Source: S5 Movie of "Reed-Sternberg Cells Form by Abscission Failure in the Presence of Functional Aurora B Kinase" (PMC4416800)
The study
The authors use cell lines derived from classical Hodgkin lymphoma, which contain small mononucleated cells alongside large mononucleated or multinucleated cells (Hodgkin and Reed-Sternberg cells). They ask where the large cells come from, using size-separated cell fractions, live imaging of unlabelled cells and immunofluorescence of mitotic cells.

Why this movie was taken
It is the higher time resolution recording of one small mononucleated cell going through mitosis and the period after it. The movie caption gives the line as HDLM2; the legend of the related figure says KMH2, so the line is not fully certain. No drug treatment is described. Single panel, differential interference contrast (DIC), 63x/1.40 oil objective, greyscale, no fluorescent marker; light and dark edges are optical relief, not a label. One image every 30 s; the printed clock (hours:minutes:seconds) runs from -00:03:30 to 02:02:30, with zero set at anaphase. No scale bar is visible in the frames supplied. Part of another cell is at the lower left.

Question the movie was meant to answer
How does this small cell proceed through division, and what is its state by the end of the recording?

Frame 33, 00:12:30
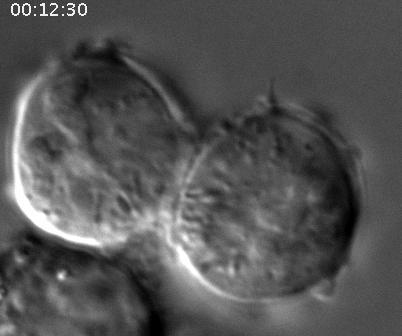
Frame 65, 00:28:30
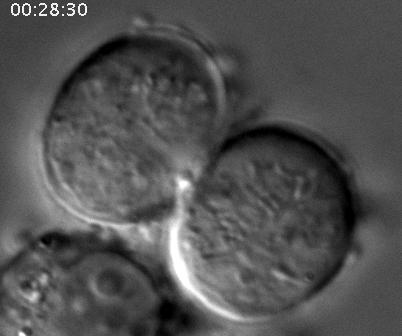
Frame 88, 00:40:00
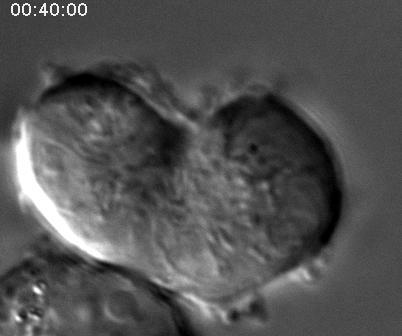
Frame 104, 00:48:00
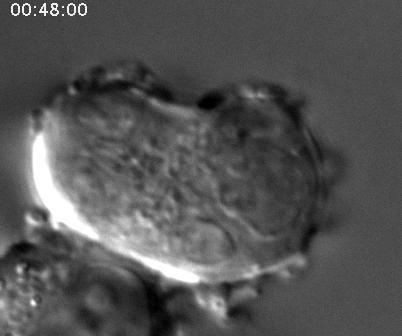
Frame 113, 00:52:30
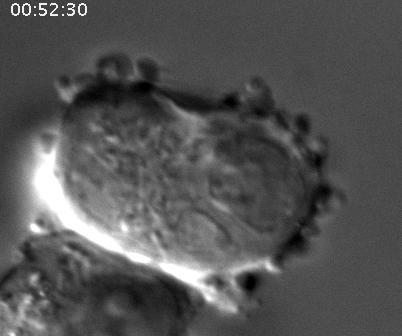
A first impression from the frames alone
The border lengthens and stays sharp before it opens at one end, which is awkward for simple bridge widening. Frames: the daughters meet at a narrow neck with a compact body at 28.5 min. They then flatten along a longer, sharp border, with small beads at both ends of the contact at 36 min, and the border is lost from the neighbour's end by 38-40 min while the opposite cleft remains. Inference: an uncut bridge that simply widens should open at the midbody, without first building a long double membrane. Zipping up by adhesion followed by opening fits either membrane fusion at an edge or a bridge displaced to that edge. Knowing where the midbody sits would separate the two. The beads could be the midbody, its remnant or small blebs.

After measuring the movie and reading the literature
Sister cells flatten together, then rejoin from one end
In one filmed division, two sister lymphoma cells pressed together along a growing border that then faded within about three minutes from the end opposite the spot the authors mark as their last connection; this is odd in detail but can still be explained by that connection widening.

In this one Hodgkin-lymphoma division, sister cells that are nearly separate 25-30 min after anaphase look like one cell by 40-48 min. The first reader noticed that before rejoining they build a longer, sharp border, which disappears from one end. Both points are in the pixels. The contact grows from 25-35 px at 26-29 min to 108 px at 37.5 min, roughly 2.5 to 11 um. At 37.5 min the edge is sharp along its length (41/38/44 grey levels from top to bottom; controls about 4). One minute later the bottom third, beside the neighbour, is at background, while the top third stays above control to 41 min. Global focus and editing do not explain this. Local texture beside the lost third is nearly steady as it vanishes, although the pair was turning shortly before.

The reader said the midbody position would decide. A compact body is tracked in both directions at the upper end of the border from 28 to 37 min. The paper's midbody arrows point to that cleft. So the border is lost first opposite the labelled midbody, in 1 of 1 finely timed events. The lower bead is a short-lived speck resembling the neighbour's granules; it could still be midbody material.

This does not defeat bridge widening. Flattening occurs in 2 of 4 other movies: S2 before rejoining, and S4, whose sisters later separate. One-ended opening is seen in 0 of 4, and only S2 could have shown it; at 2.5 min per frame its waist looks two-sided. A control test also went against a simple reading: in S4 the seam falls to control level at frames 441-451 although the sisters are separate. A lost DIC seam is thus not proof of opening. Here the filled clefts, shared cytoplasm and later rounded cell make rejoining likely, but they do not locate the first opening. Without z sections or a marker, that is untested. An uncut bridge outside the focal plane could widen until it reaches the lower cleft, leaving its midbody above; this is inference.

The paper reports furrow regression with a bridge still present and prints stills of these stages, but not the lengthening or the end that opens. S1 Fig adds nothing on this. Re-fusion of tethered Hodgkin sisters is known; the original report could not be opened.

Verdict: observation confirmed in one cell, inference partly supported. Bridge regression about 72%; membrane fusion away from the midbody about 10%. Fast 3D imaging with membrane and MKLP1 markers would decide.

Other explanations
1. Breach or edge fusion in the apposed membranes away from the midbody: about 10%. For: order of seam loss, several um from the labelled midbody; no local defocus. Against: 0 of 1 other rejoining events supports it (S2, poor resolution); no marker.
2. The lower speck is the true midbody, so opening begins there: about 8%. For: present in the lower cleft at frames 79-83, with a possible spot by the seam end at frame 84. Against: not traceable earlier, looks like neighbour granules; the upper body has the continuous track.
3. Tilted partial furrow with the pair rolling, the seam only leaving the section: about 6%. For: angle and texture changes before 37.5 min, broad diffuse residual seam. Against: texture and angle almost steady at the moment of loss.
4. No opening, as in S4: about 4%. For, and stronger than I first allowed: in S4 frames 441 and 451 the expected seam line gives steps of 6-11, at or below the control means in most thirds (451: 6.5/7.0/6.2 versus 23/9/17), although these sisters later separate. Loss of a DIC seam is therefore not proof of opening. Against: here both clefts fill and granular cytoplasm with a small nucleus-like profile occupies the border zone, and the paper's last panel, labelled 7:26:30, shows one rounded cell.
5. Global focus or editing artefact: not supported.

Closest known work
PMC4416800 (opened; the source, and the nearest opened): same cell and event, reported as furrow regression with the midbody still present. Left over: the border grows first and is lost first at the end opposite the labelled midbody, in one event.
Rengstl et al. 2013 PNAS, PMC3870723 (tried, not in the open collection, not read): known here only through citing papers as incomplete cytokinesis and re-fusion of tethered small Hodgkin sisters. It may already show this geometry; untested.
PMC5432067 (opened in passages): restates re-fusion of tethered sisters; no geometry.
PMC8024192 (opened in passages): review, same statement.
PMC4910772 (opened in passages): a nanotube fibre blocks constriction, giving binucleate cells; different trigger.
PMC6702736 (opened in passages): septins hold an uncut bridge, which regresses once they leave, giving binucleate cells; no opening direction in the passages read.

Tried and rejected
Whole-cell segmentation to test rolling: merged the pair with the neighbour, not used. First seam metric in fifths: noisy controls, replaced by thirds with jitter. Forward tracking past frame 83 jumped to interior texture. Lower speck could not be traced back. S2 as a second test of opening end: too coarse, granules in the neck, and what is visible is more two-sided. S4 seam metric as a control: it went against using seam loss as proof of opening; its control lines are noisy because granules and nuclear rims cross them, and the seam position at frames 441-481 was guessed from the notches. In the frames with a seam visible by eye (141-281) most but not all thirds beat control p95. Literature searches for opening away from the midbody between sisters found no match, a limited search.

